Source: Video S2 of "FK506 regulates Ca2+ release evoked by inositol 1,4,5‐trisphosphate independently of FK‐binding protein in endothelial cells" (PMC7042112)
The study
The authors open rat mesenteric arteries flat and image calcium in many cells of the intact endothelium. They examine two kinds of calcium channel on the internal store, IP3 receptors and ryanodine receptors, and test what the immunosuppressants FK506 and rapamycin do to calcium signalling.

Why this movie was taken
It is part of the basic description of the uncaging method, with no test drug mentioned. A second-order mesenteric artery from a male Sprague-Dawley rat was loaded with the calcium indicator Cal-520 (5 µM; brighter when calcium rises) and membrane-permeant caged IP3 (5 µM). A light flash of about 1 ms frees IP3 in a spot about 70 µm across, after 15 s of baseline; the spot is not outlined in the frames shown. Left: raw grayscale Cal-520. Right: the same image in the fire colour table (blue low, red higher). Acquired at 10 frames per second with a 40× objective; the printed clock runs 0.0 to 99.5 s, and an "IP3 Uncaged" label is printed in the last frame. Scale bar 50 µm.

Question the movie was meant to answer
Does local release of IP3 change calcium in the endothelial cells and, if so, where, when and for how long?

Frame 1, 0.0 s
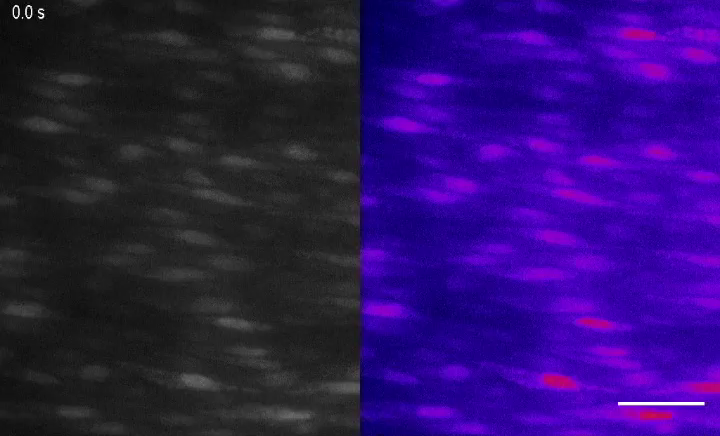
The endothelium, the single cell layer lining this small resistance artery, is at rest before the flash. Its cells lie flat and elongated along one shared axis, which is normally the direction of blood flow. The oval bright areas, roughly 20 µm long, are probably nuclei and the thicker cytoplasm around them, and the thin cell margins between them are faint.

In endothelium generally, agonists such as acetylcholine activate phospholipase C, which makes IP3. IP3 opens its receptors on the endoplasmic reticulum, and stored calcium enters the cytosol. That calcium activates nitric oxide synthase and calcium-gated potassium channels, which relax the underlying muscle, while SERCA and plasma membrane pumps restore the resting level. The experiment skips the surface receptors: caged IP3 inside the cells stays inactive until light frees it in a patch likely to span several cells. It therefore tests whether the IP3 receptors and stores respond, and whether the signal stays local.

Cal-520 is dim in most cells and moderately brighter in a scattered few, with no patch of raised signal, which fits low resting calcium. The cell-to-cell differences could equally reflect dye loading or cell thickness, and a single frame cannot exclude spontaneous calcium activity in individual cells.

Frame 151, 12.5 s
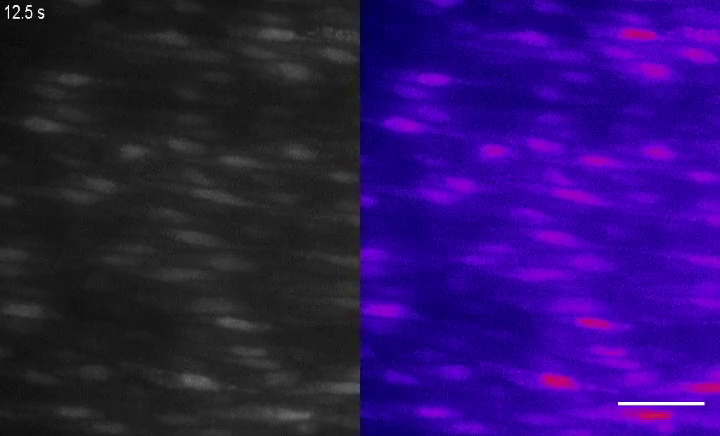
The endothelium stays at rest through almost all of the baseline, and before any IP3 is released only one cell clearly changes. This cell, at one end of a loose row of four brighter cells, shows a modest Cal-520 rise of roughly a fifth that builds over several seconds from about 6 s, is strongest near 11 s and is still slightly up at 12.5 s. Its neighbours stay flat, so any calcium rise remains within that cell. It is probably spontaneous store release, known from other endothelial preparations, through IP3 receptors opened by the cell's own background IP3. Slow calcium entry could also explain it.

The cells that were brightest at the start hold nearly the same level, which favours dye loading or thickness over ongoing transients as the source of their brightness. With no general rise, the imaging light shows no sign of uncaging IP3, leaving a quiet, though not perfectly silent, baseline.

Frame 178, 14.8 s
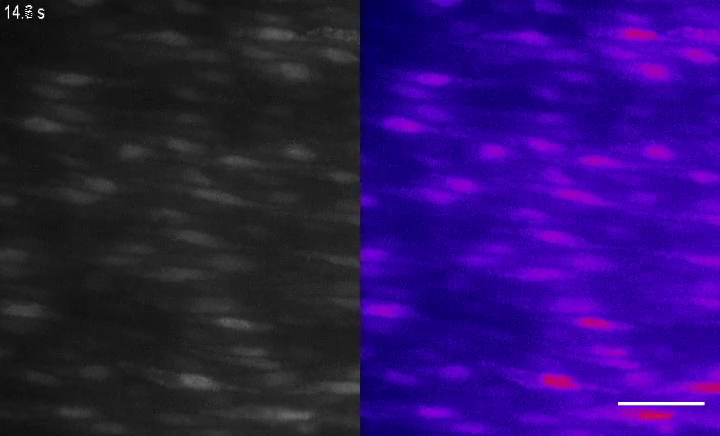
The one active cell is returning to rest, and the rest of the endothelium stays quiet up to the last moment before IP3 is due to be released. In that cell, at the end of the loose row of four, Cal-520 is still slightly raised at 12.5 s, then fades gradually to about the level of its row neighbours by 14.8 s. A rise and fall over several seconds, confined to one cell, fits a small spontaneous calcium release better than sustained calcium entry. SERCA and plasma membrane pumps are probably clearing the calcium, although a brief focus change at that cell is not fully excluded.

No neighbour brightens as this cell declines, so the event gives no sign of spreading. The other cells hold their earlier levels, and no patch of raised calcium has appeared. This leaves a steady baseline against which a response to the flash, due at about 15 s, can be judged.

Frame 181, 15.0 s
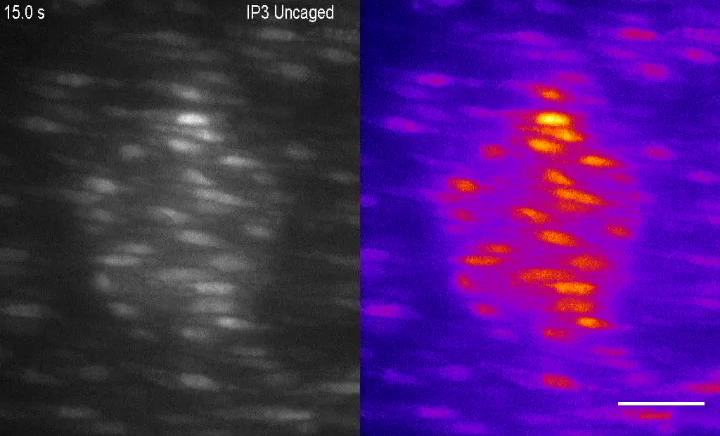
The flash has released IP3, and the first sign of a calcium response appears in one compact group of roughly two dozen endothelial cells. Between 14.8 and 15.0 s, Cal-520 rises in these cells almost together, while those beyond the group stay near baseline. IP3 receptors can open within tens of milliseconds, so stored calcium is probably already entering the cytosol. The rise is uneven: one cell that was barely visible before the flash is now the brightest, which fits differences between cells in IP3 sensitivity, store content or flash intensity.

Some of this first signal may be fluorescence excited by the flash itself, since a haze also fills the spaces between cell bodies; only a rise that persists would confirm calcium release.

The patch, about 110 by 150 µm, exceeds the nominal 70 µm spot. Scattered light could explain this; diffusion of IP3 from cell to cell is probably too slow to do so, and no travelling wave is visible.

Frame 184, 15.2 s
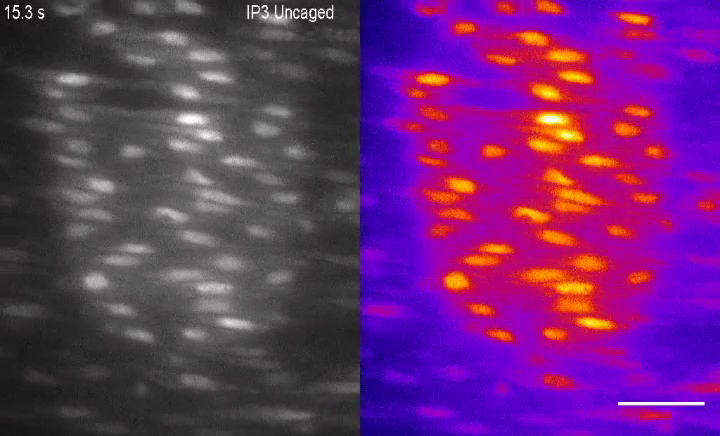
The calcium response outlasts the roughly 1 ms flash, so it is a real rise, probably from the stores: by 15.3 s on the printed clock Cal-520 has risen further in the first group, and over 40 cells respond instead of fewer than 30. The haze between nuclei has also strengthened, so it is probably mostly calcium in thin cytoplasm rather than flash glow. One lens-shaped, cell-sized gap roughly doubles in signal yet stays the dimmest area; this could be its own calcium or glow from active neighbours.

The recruitment moves outward. Cells at the sides join over about 20 to 25 µm, those at one end over more than 40 µm, and the opposite end advances less. In this preparation, local IP3 release starts waves that cross cells at about 70 µm/s (PMC12243451), which fits the sides. The longer reach is faster, so scattered light probably freed some IP3 there directly. That work found gap-junction diffusion unimportant for the wave, favouring IP3 made anew in each cell; nothing here tests the route.

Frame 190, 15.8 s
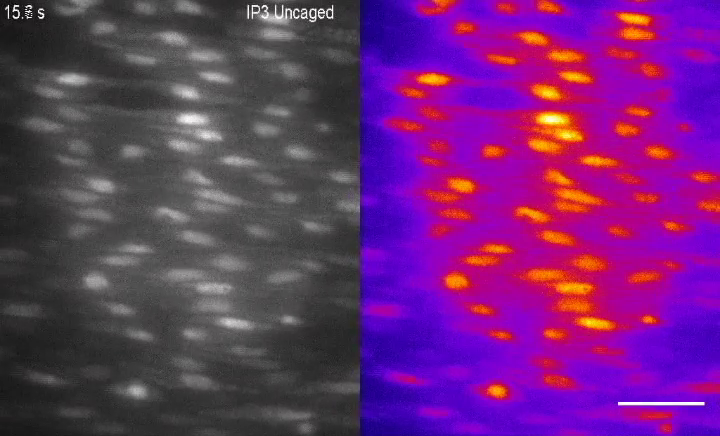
The calcium response is now expanding at its edge while its core has peaked and is already subsiding. Between 15.3 and 15.8 s, more than a dozen further cells switch on one after another around the group, most clearly beyond one side. Cells 15 to 30 µm out typically rise near 15.5 s and those 30 to 45 µm out slightly later, an outward order compatible with a wave near the 70 µm/s reported for this preparation (PMC12243451). In the first responders Cal-520 falls by almost a fifth of its rise, as does the glow between their nuclei. Their receptors are probably beginning to inactivate as pumps clear calcium.

One cell about 30 µm beyond the group goes from a faint spot at 15.3 s to strongly bright by 15.5 s, while some cells nearer the group stay dim. That strong, late response suggests self-amplifying release once a threshold is crossed, with sensitivity differing between cells. At another border cell, calcium first appears as a bright spot at the end facing the group.

The dim gap between active cells now fades with its neighbours, as glow or a weak response of its own would.

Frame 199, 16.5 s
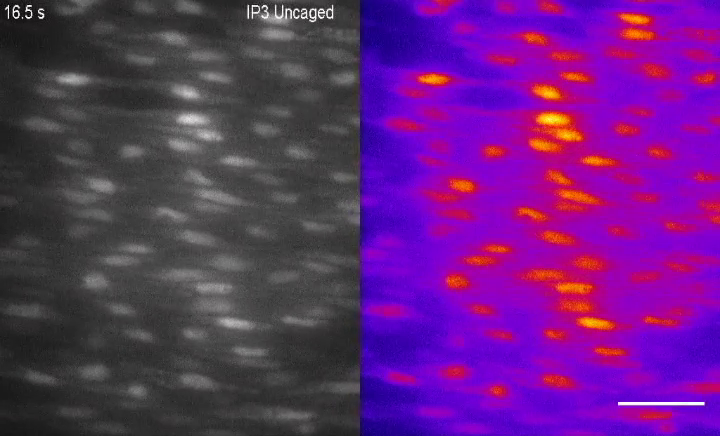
The patch keeps clearing calcium throughout while the response still creeps outward, one cell at a time. From 15.8 to 16.5 s, Cal-520 loses about 15 to 17% of its rise in central and flanking cells alike, and falls in the thin cytoplasm between nuclei. The central cells look more persistent mainly because they started brighter. SERCA and plasma membrane pumps are probably removing calcium at similar rates across the group.

At one border, the bright spot at the end of a cell facing the group extends along that cell until about 16.3 s, at roughly 25 to 30 µm/s. This suggests regenerative release travelling inside the cell, and its origin fits a trigger from active neighbours without showing how the trigger crosses. A few other border cells also switch on late. The distant cell that lit at 15.5 s is already fading as a cell about 25 µm away rises, so these outer transients can be brief. The gap remains the dimmest area and fades with its neighbours.

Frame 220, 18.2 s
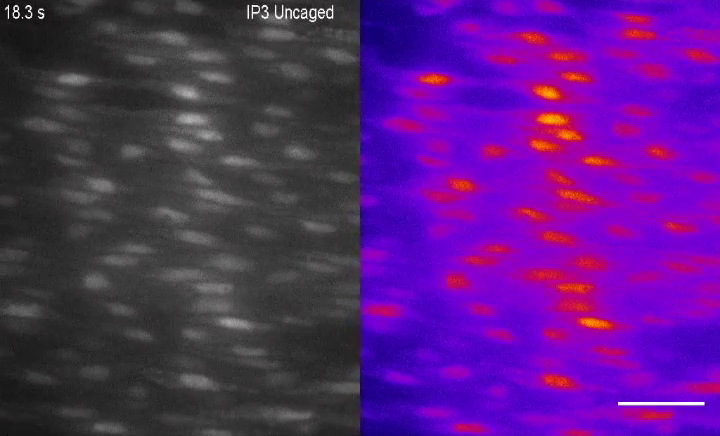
The first responders are in recovery while the response reaches its last outlying cells. From 16.5 to 18.3 s on the printed clock, Cal-520 loses about a quarter of its remaining rise in the patch, only slightly faster at the flanks than in the central cells, and the thin cytoplasm between nuclei fades too. SERCA and plasma membrane pumps are probably outpacing release everywhere in the patch. A bright row of cells crossing the cells' long axis stands out largely because it rose highest; a little more IP3 at the centre may also slow its decline.

Outward recruitment is sparse but still under way. Cells more than 45 µm beyond the first group typically rise near 17 s, including some close to opposite edges of the field, then start to fade. By about 18 s roughly 68 of 80 cells have shown a rise of their own, so the signal has passed well beyond the cells that answered first. This outward order fits a wave that slows and thins with distance; spontaneous activity could explain single cells, but few were active before the flash.

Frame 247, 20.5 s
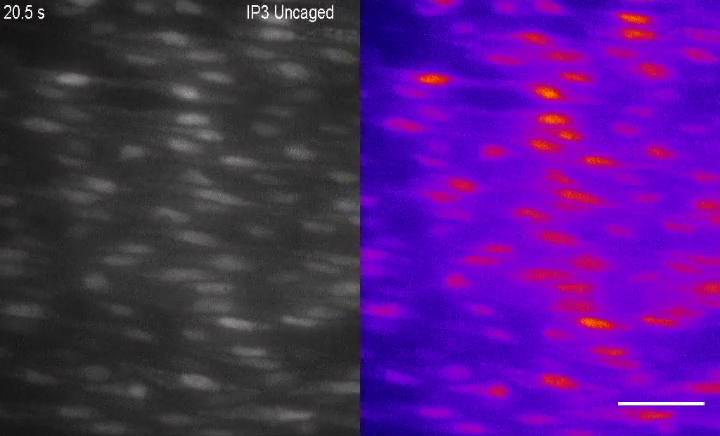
The patch keeps clearing calcium, while several cells outside it begin to release calcium a second time about 5 s after the flash. From 18.3 to 20.5 s, Cal-520 loses another 27 to 30% of its remaining rise in the patch, smoothly and with no second rise. IP3 there is probably being broken down, letting SERCA and plasma membrane pumps catch up.

Beyond one side of the patch, the border cell that had carried the travelling release has faded, then rises again between 19.8 and 20.3 s, and a cell close by follows. An isolated cell beyond one end, which first fired near 15.5 s, also peaks again near 20.3 s. Both repeat after about 4.5 s, so these are repeated releases, not delayed first ones. Their stores have probably refilled and their IP3 receptors recovered while some IP3 remains, the usual basis of calcium oscillation. Cells between them and the patch centre mostly fade, so no second front links them, and the re-firing cells are not synchronised closely enough to show a shared trigger.

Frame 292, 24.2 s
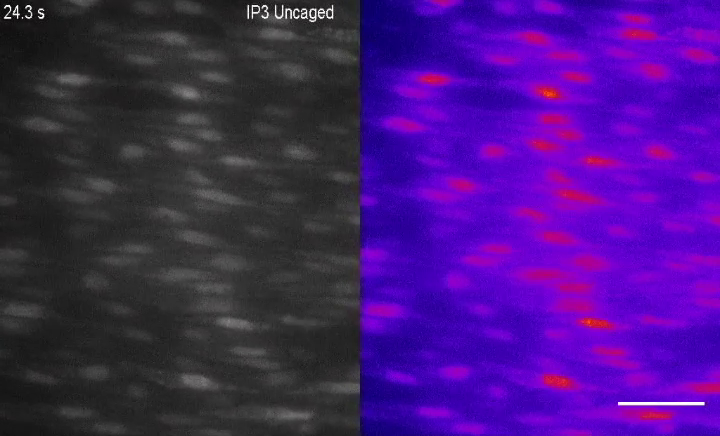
The endothelium has split into two behaviours: the flashed patch recovers smoothly, while many cells around it pulse. From 20.5 to 24.3 s on the printed clock, Cal-520 in the patch falls to about a quarter of its peak rise, with no cell there firing again. Outside it, about 18 of some 50 cells give a brief pulse. Side and end cells that switched on by 20.5 s peak and are mostly dim by 22.3 s; others peak near 21.5 s, 22.5 s and 23 to 23.5 s at several places around the patch. Most had already fired once after the flash, but one cell about 30 µm beyond an end shows its first clear pulse only at 21.2 s.

Such short pulses fit regenerative release that soon shuts off through receptor inactivation and pumping, then recovers. Their number, against a single pulse in the whole 15 s baseline, makes a lasting effect of the flash more likely than spontaneous activity. Intermediate IP3 in these outer cells, against higher IP3 in the patch, would explain pulses in one zone and a smooth decline in the other.

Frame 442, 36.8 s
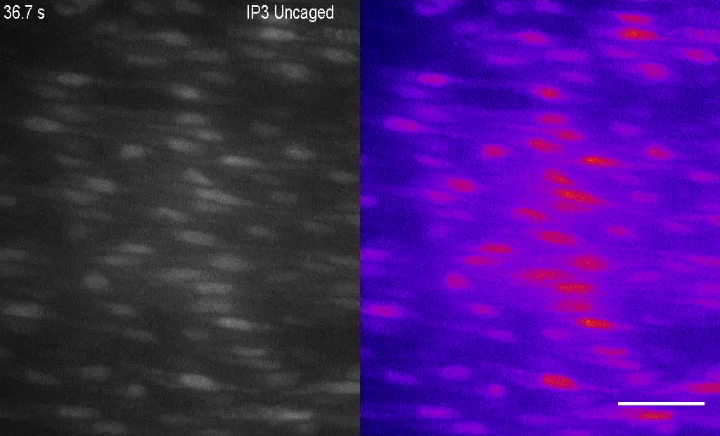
The endothelium enters a late phase: clearance in the flashed patch stalls and slightly reverses, while cells around it fire repeated calcium pulses. Cal-520 in the patch bottoms out near 28 to 30 s, about two thirds above each cell's own pre-flash level, then edges upward to 36.7 s on the printed clock. This is measured against the same cells, so dye loading and thickness cannot explain it, and cells far away do not rise with it. Residual IP3 or calcium entry triggered by store depletion could be balancing the pumps; a lasting effect of the flash on the cells is also possible.

Outside the patch, more than half of the cells pulse at least once, about 50 pulses in all with the few inside. One cell well to the side peaks near 28.7 and 33.2 s. A cell beyond one end fires near 25.8 and 31.3 s, and a small cell near it at 26.3 s. Neighbours keep different times, so each release mostly stays within its cell. So much activity after an almost silent baseline favours oscillation set off by the flash over spontaneous release.

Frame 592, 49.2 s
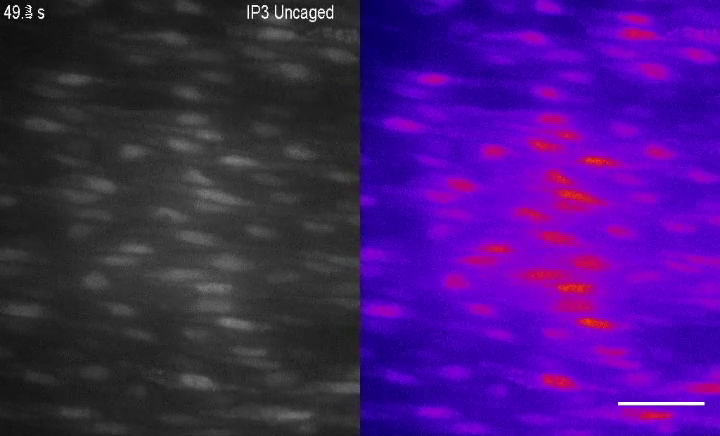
Several endothelial cells outside the patch now oscillate, while the patch itself creeps up on a sustained plateau. The clearest oscillator, roughly 70 µm to the side of the patch centre, peaks near 38.2, 42.8 and 47.3 s, an interval of about 4.5 s, and falls back between pulses. It is not alone: about 14 outer cells pulse in this interval, including one beyond an end at 37.3 and 45.0 s and others beyond the opposite end at their own times. Repeated release probably reflects IP3 receptors opened by calcium's positive feedback, then inactivating while pumps clear the cytosol and refill the store. Pulsing cells that were quiet before the flash point to IP3 raised by it, directly or through IP3 made anew as the response spread.

Cal-520 in patch cells, and in the thin cytoplasm between them, rises to about 80% above the pre-flash level by 49.3 s, with few pulses. The raised area matches the area that responded first at 15.0 s rather than the wider spread, so it marks where IP3 was released. Slow calcium entry or residual IP3 could sustain it.

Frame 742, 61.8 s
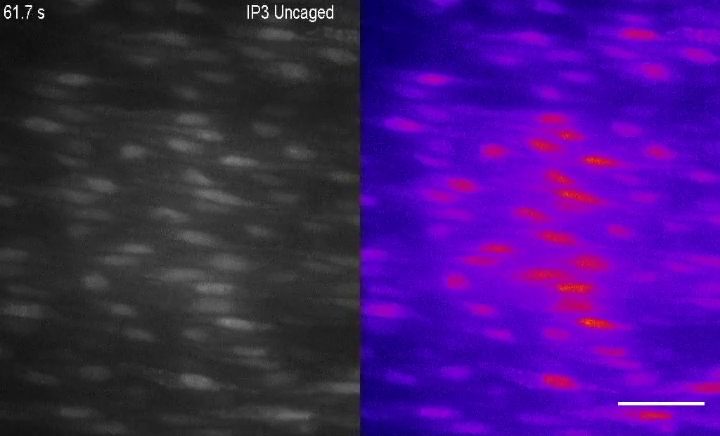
The endothelium stays in its late phase, with about ten cells outside the patch still pulsing and the patch on a plateau that has stopped rising. The cell about 70 µm to the side, the clearest oscillator, peaks near 54.3 and 59.5 s at similar height, now about 5 s or more apart, and returns almost to its starting level between pulses. Its immediate neighbours barely change, so each release stays within the cell. Other outer cells fire smaller pulses at their own times, and the total is lower than in the preceding interval. A longer gap between pulses would fit falling IP3, because receptors then take longer to reach threshold, although slower store refilling would do the same.

Patch cells, and the thin cytoplasm between them, hold level to about 55 s and then dim slightly. Their signal is still almost 80% above its pre-flash level. Cells far outside that never responded clearly keep their own level, so the dimming is probably slow clearance rather than bleaching.

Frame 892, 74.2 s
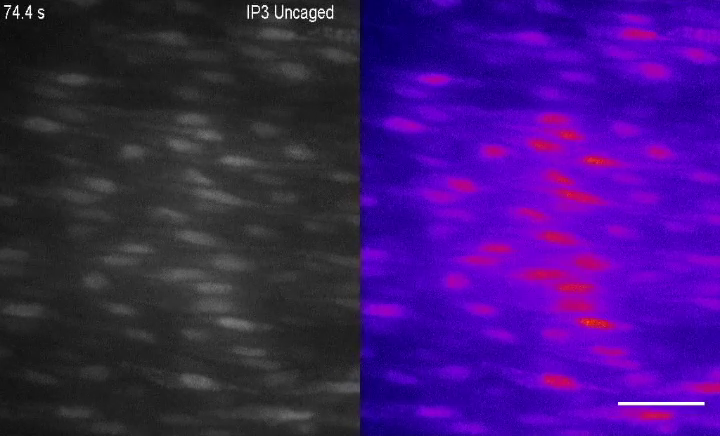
The flashed patch has resumed clearing calcium, slowly, while about ten cells outside it still release calcium almost a minute after the flash. Cal-520 in the patch slips from almost 80% to about 70% above its pre-flash level, with no new general rise. Distant cells that never responded clearly stay at their own baseline, so bleaching or dye loss explains little of this; pumps are probably edging ahead as the remaining IP3 or calcium entry wanes.

The cell about 70 µm to the side, the steady oscillator, fires at 66.5 and 72.5 s, its pulses now about 6 s apart. Another cell, well beyond one end, is raised near 64 s, dim by 68 to 70 s, bright near 72 s and fading by 74.4 s. Smaller pulses come from several others around the patch. Neighbours mostly keep different times, so each cell runs its own cycle of store release and refilling. Persistence of the same oscillators, at lengthening intervals, suggests the effect of the flash is still fading in them, though their own background IP3 may now contribute.

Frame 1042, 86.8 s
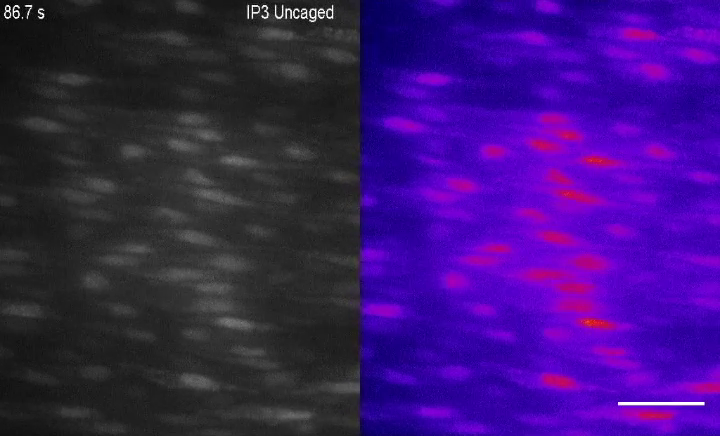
The flashed patch keeps clearing calcium very slowly, and the oscillations around it are dying away. From 74.4 to 86.7 s on the printed clock, Cal-520 in the patch slips from about 70% to about 60% above its pre-flash level, while distant cells that never responded clearly stay near theirs. That contrast fits pumps gaining slowly as IP3 or calcium entry falls, and makes bleaching a minor factor. Because each cell is compared with itself, the brightness left in the patch is not just dye loading or thickness.

The steady oscillator to the side fires once more at 77.5 s, more weakly than before, and then gives no clear pulse. A cell beyond one end fires weakly at about the same time. Two adjacent cells at the side of the patch, roughly 70 µm from its centre, rise together near 76 s, one strongly, and are dim again by 78.5 s. Their shared timing could reflect communication between them, coincidence, or light from the brighter one. Fewer outer cells are active than before, and nothing spreads further.

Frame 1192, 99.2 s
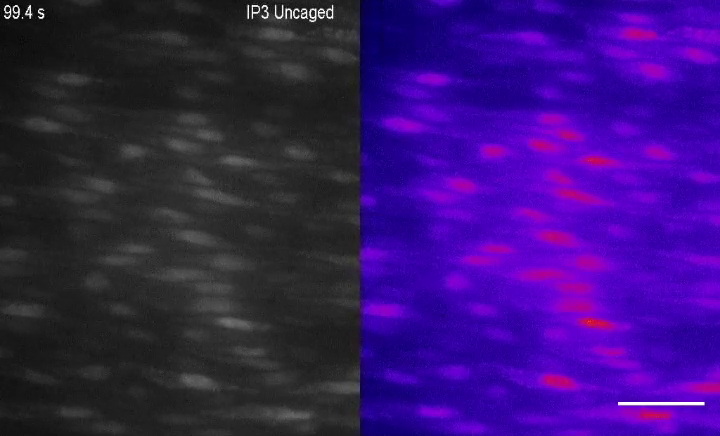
The endothelium ends the recording quiet but not fully recovered: the flashed patch is still clearing calcium, and only a handful of cells pulse. Cal-520 in the patch falls from about 60% to about 45% above its pre-flash level, while cells outside are typically only about 5% above theirs. One cell at the patch's side edge gives a train of small pulses near 87, 90 and 94 s. Another, well beyond one end, brightens near 91 s and fades, and a repeat responder beyond the opposite end fires again at 98 s. None recruits its neighbours, and at this rate spontaneous release is as plausible as a remnant of the flash.

Overall, IP3 release evoked calcium within about 0.2 s in a patch wider than the nominal spot, and the rise spread outward until most visible cells had responded within about 3 s. The patch then lost three quarters of its rise in about ten seconds and kept a slowly fading plateau, while cells around it pulsed repeatedly for about a minute. The lasting signal was local; the first wave was not.

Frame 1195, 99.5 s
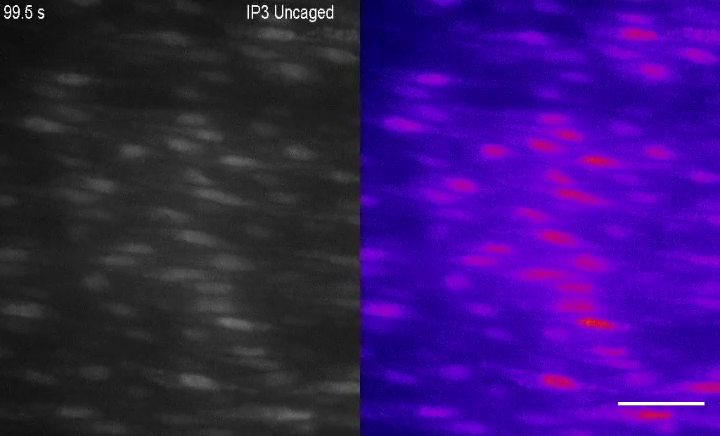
The endothelium does not visibly change over the last 0.1 s on the printed clock (99.4 to 99.5 s). Cal-520 holds its level in the flashed patch, in the thin cytoplasm between its cells and in the cells beyond, apart from frame-to-frame noise. Soon after the flash, a similarly short interval was enough to show new cells switching on, so no release of that speed and size is under way here. Slow clearance or weak calcium entry would be too gradual to detect over so brief a step.

The recording therefore ends with release and removal of calcium close to balance. Patch cells typically remain about 40% above their own pre-flash signal, while most cells outside are within a few percent to about 15% of theirs. The patch has therefore not fully recovered. Residual calcium is the likeliest reason, but a lasting change in the dye caused by the flash is not excluded.

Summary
Endothelial cells store calcium in the endoplasmic reticulum, and IP3 opens receptors that release it; pumps then clear it. Before the flash only one cell changed, peaking near 11 s. By 15.0 s, Cal-520 rose almost together in a compact patch of cells, and over 40 cells were responding by 15.3 s. The patch peaked then, while cells further out switched on in outward order, about 68 of 80 by 18 s. Patch cells cleared calcium at similar fractional rates, losing about three quarters of their rise by 25 s. Two behaviours followed. The patch stayed on a plateau, rising slightly to 50 to 55 s and then fading. Many cells around it pulsed repeatedly, the clearest ten times between 28.7 and 77.5 s, fewer and weaker with time.

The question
Largely answered. Calcium rose within about 0.2 s where cells first responded (15.0 s frame), against the quiet baseline at 0.0 and 14.8 s. It then spread to most of the visible field, about 210 by 255 µm, so the first response was not confined to the nominal 70 µm spot. Other work in this preparation describes such waves travelling about 70 µm/s without needing gap-junction diffusion (PMC12243451). The strong response lasted about ten seconds (20.5 and 24.2 s frames). At 99.5 s patch cells were still about 40% above their own pre-flash signal, and cells outside typically about 5%. The movie alone cannot prove that IP3 caused it, or separate scattered uncaging from spread: it lacks a flash without caged IP3, an IP3 receptor blocker and an outlined spot.

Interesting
1. The late plateau fills the area that responded first at 15.0 s, not the wider spread. It rises after 30 s while distant cells do not, so dye loading, bleaching or drift do not explain it. Residual IP3, store-operated entry or flash damage could. Sure they did not fully recover; unsure why. Test: remove external calcium, and flash without caged IP3.

2. Cells around the patch oscillate while patch cells mostly do not. About 30 of 80 cells pulsed between 20 and 34 s, against one in the whole baseline; in the paper's acetylcholine movie about 9 of 84 cells pulsed in nearly a minute before the drug. Fairly sure the flash set this off, perhaps through intermediate IP3 in these cells; unsure of the mechanism. Test: flashes at graded energy, with and without phospholipase C block, against long unflashed recordings.

3. One cell-sized gap stays the dimmest area among active neighbours, though its signal roughly doubles and fades with theirs. It may be a weakly loaded cell that responded, or a gap filled by neighbours' glow. Sure it is dim; unsure whether it responded. Test: confocal imaging, ionomycin, and staining of nuclei and cell borders.

